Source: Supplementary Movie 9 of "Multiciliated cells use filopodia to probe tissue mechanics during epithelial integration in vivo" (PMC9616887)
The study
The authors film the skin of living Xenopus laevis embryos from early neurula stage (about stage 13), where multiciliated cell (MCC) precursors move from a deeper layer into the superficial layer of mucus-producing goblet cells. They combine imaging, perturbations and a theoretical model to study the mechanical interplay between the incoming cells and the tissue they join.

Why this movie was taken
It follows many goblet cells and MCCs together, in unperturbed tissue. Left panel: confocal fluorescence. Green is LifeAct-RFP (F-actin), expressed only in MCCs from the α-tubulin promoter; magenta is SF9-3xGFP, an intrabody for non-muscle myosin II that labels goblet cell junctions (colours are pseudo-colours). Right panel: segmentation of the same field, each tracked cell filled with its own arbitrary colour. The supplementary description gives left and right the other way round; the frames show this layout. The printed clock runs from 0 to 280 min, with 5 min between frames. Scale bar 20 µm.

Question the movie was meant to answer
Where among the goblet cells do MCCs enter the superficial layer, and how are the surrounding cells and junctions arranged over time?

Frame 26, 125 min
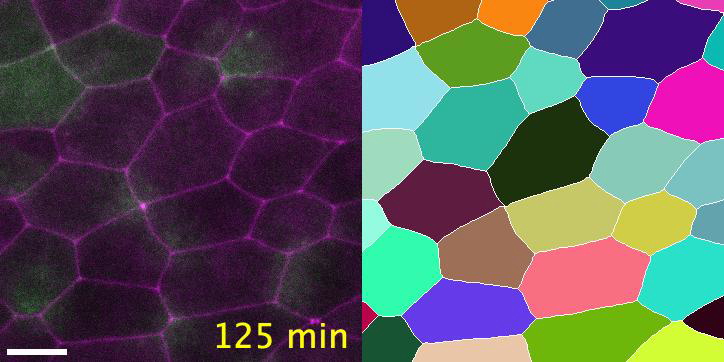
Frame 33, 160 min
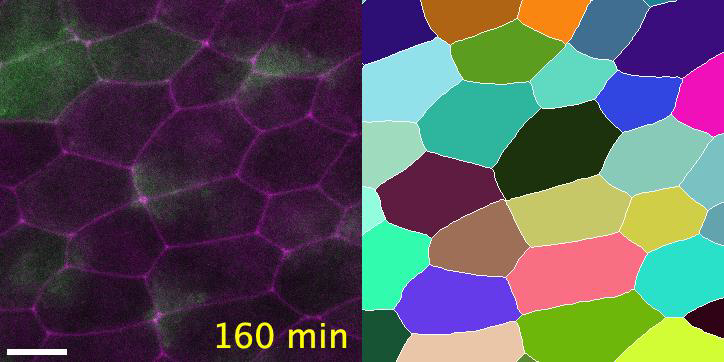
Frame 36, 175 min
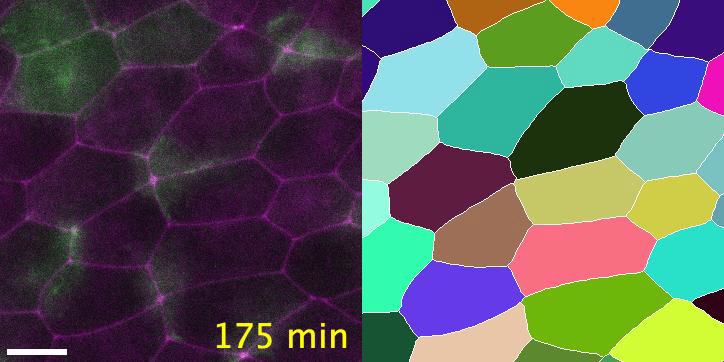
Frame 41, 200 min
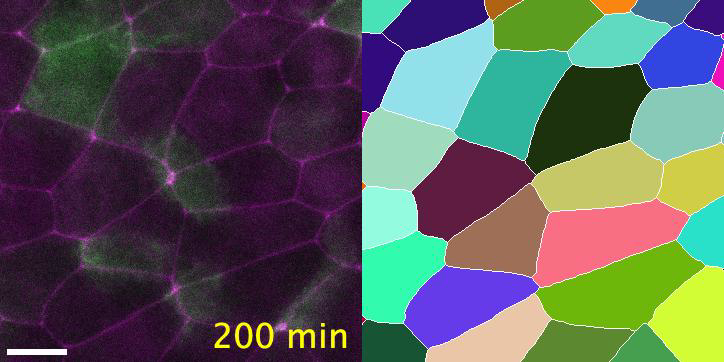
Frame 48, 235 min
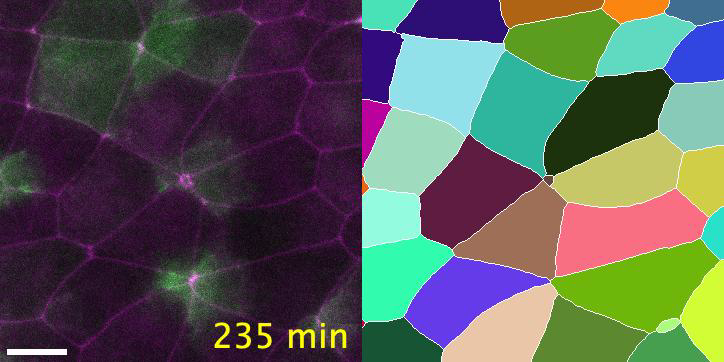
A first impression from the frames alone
The central rosette forms as a vertex slides along a goblet border of nearly constant length; the border shortens only after the MCC opens. The notes describe the edge above the central vertex as collapsing. Measured roughly on the close-ups, the junction continuing above it lengthens over the same period, from about 20 µm (110 min) to 27 (160), 30 (175), 33 (190) and 36-37 (215 min), while the lower edge falls from about 15 µm to almost nothing. Their sum stays near 35-39 µm. One goblet cell's border therefore keeps its total length while the vertex between its two left-hand neighbours moves down to the MCC site. After the domain opens, the upper junction shortens from about 36 µm (230 min) to 28 µm (280 min), more than a domain widening from 3-5 to about 9 µm would obviously take up. The junction lies mostly across the tissue stretch, so its lengthening is hard to explain by that stretch. Inference: the precursor pulls a vertex along a border that behaves as a near-constant cable, and the pull is released at opening. A local shear is the main alternative, since the cell farther left also becomes taller around 205-230 min.

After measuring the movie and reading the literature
Border length shifts through ordinary neighbour swaps
Beside one entering ciliated cell in frog skin, one edge of a neighbouring cell shrank as the next edge grew, but their total did not stay fixed and the later shortening came from a second neighbour swap at the far end, so a fixed-length cable that is later released is not needed.

The first reader proposed that an entering multiciliated cell (MCC) drags a vertex along a goblet cell border of fixed length, and that the border relaxes when the MCC opens. The decisive tests, laser cuts and marked junction points, cannot be run on this movie, and a clean MCC-free control is almost lacking. What follows is geometry from one border in one field.

The trade of length is real. Between 110 and 215 min the edge above the central vertex shrinks from 14.6 to 5.4 µm and the next edge grows from 19.7 to 37.3 µm. Their sum holds at about 34-38 µm until 175 min, then reaches 42.7. The vertex between them barely moves relative to the cell until 160 min and slides down mostly while the sum rises. So a constant sum does not mark the sliding.

The later shortening is real as well, but has another cause. The top end of the upper junction goes through its own neighbour exchange: edge 3-18 disappears after 225 min and a new contact with cell 13 grows to 13.3 µm by 280 min. With it, the border goes from 37.4 to 39.9 µm, so nothing recoils.

The orientation argument is wrong: the growing edge lies 17° from the stretch axis and the shrinking one 12° from the compression axis. Across the field, 10 of 12 edges near the stretch axis lengthen and 12 of 14 near the compression axis shorten or vanish. This does not exclude an MCC pull. Uniform strain explains under half of the change, and in the paper's Fig. 6f junctions under MCCs with blocked myosin do not shorten. Also, 14 of 15 collapsing edges had some LifeAct nearby. The two causes cannot be separated here.

As a wider rule, conserved length does poorly: 31 of 43 adjoining edges grow, but only 17 of 43 sums stay within 10%. In Movies 11 and 12 the visible next edges do not take up the lost length (0 of 2), though other adjoining edges are out of view. In favour of the first reader, the sum changes only 6% over the longer window 10-230 min.

The source paper shows this rosette in Supplementary Fig. 5i and plots collapsing edges only. Compensatory lengthening with a conserved total is already published for fly vertex sliding (PMC6037471). What remains is one slow vertebrate example of ordinary neighbour exchange.

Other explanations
A. Near-constant cable, released at opening (first reader). For: sum within 10% to 175 min; +6% over 10-230 min; strong anticorrelation r -0.98. Against: sum +24% over 110-215 min, middle vertex mostly slides while the sum rises, late loss at the far end, 0 of 2 other movies. About 5-10%.
B. MCC pull alone drives the collapse. For: LifeAct over 1-4 rises from about 9 to 40-50; paper Fig. 6f, 13 CA-MYPT against 12 control junctions. Against: the strain alignment of edges. Possible; not separable.
C. Tissue shear alone. For: alignment 10 of 12 and 12 of 14. Against: uniform strain explains under half the change; Fig. 6f. Less likely than a mixture.
D. Segmentation or drift artefact: outlines match raw myosin and lengths do not depend on drift. Under 3%; frames 45-49 have an unstable small domain.

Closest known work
PMC6037471 (Vertex sliding, Drosophila germband, eLife 2018), opened at matching passages: Fig. 2D-H reports the same measurement; the contracting edge shrinks, the adjacent edge lengthens, total constant, 168 triplets. Differs: fly, minutes, no cell entering from below; here the total is not constant. PMC9616887 (source), opened: MCC-driven junction collapse, same event, no adjoining-edge measurement. PMC6894751 (Sidekick, fly axis extension): not opened, abstract only. Left as new: one slow vertebrate example with a second exchange on the same border.

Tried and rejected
Constant-length cable and release at opening: rejected as above. My own earlier claim that the trade occurs where no MCC is present: narrowed, since only edge 1-25 stays below 20 grey levels in the census and its sums fall 35% and 4% with edges 12 and 18; 12-16 to 12-25 (29.7 to 32.1 µm, LifeAct 2-16) is a second LifeAct-poor example but reaches the image border, and 3-18 peaks at 21 only at its end. The 20-level cut is arbitrary. Bending: contour and chord of 1-3 differ by up to about 2.4 µm, too little to hide a 9 µm loss. Automatic tracking in Movie 12 lost the top vertex and was replaced by hand seeds. Strain outside the rosette for 110-215 min: too few cells.

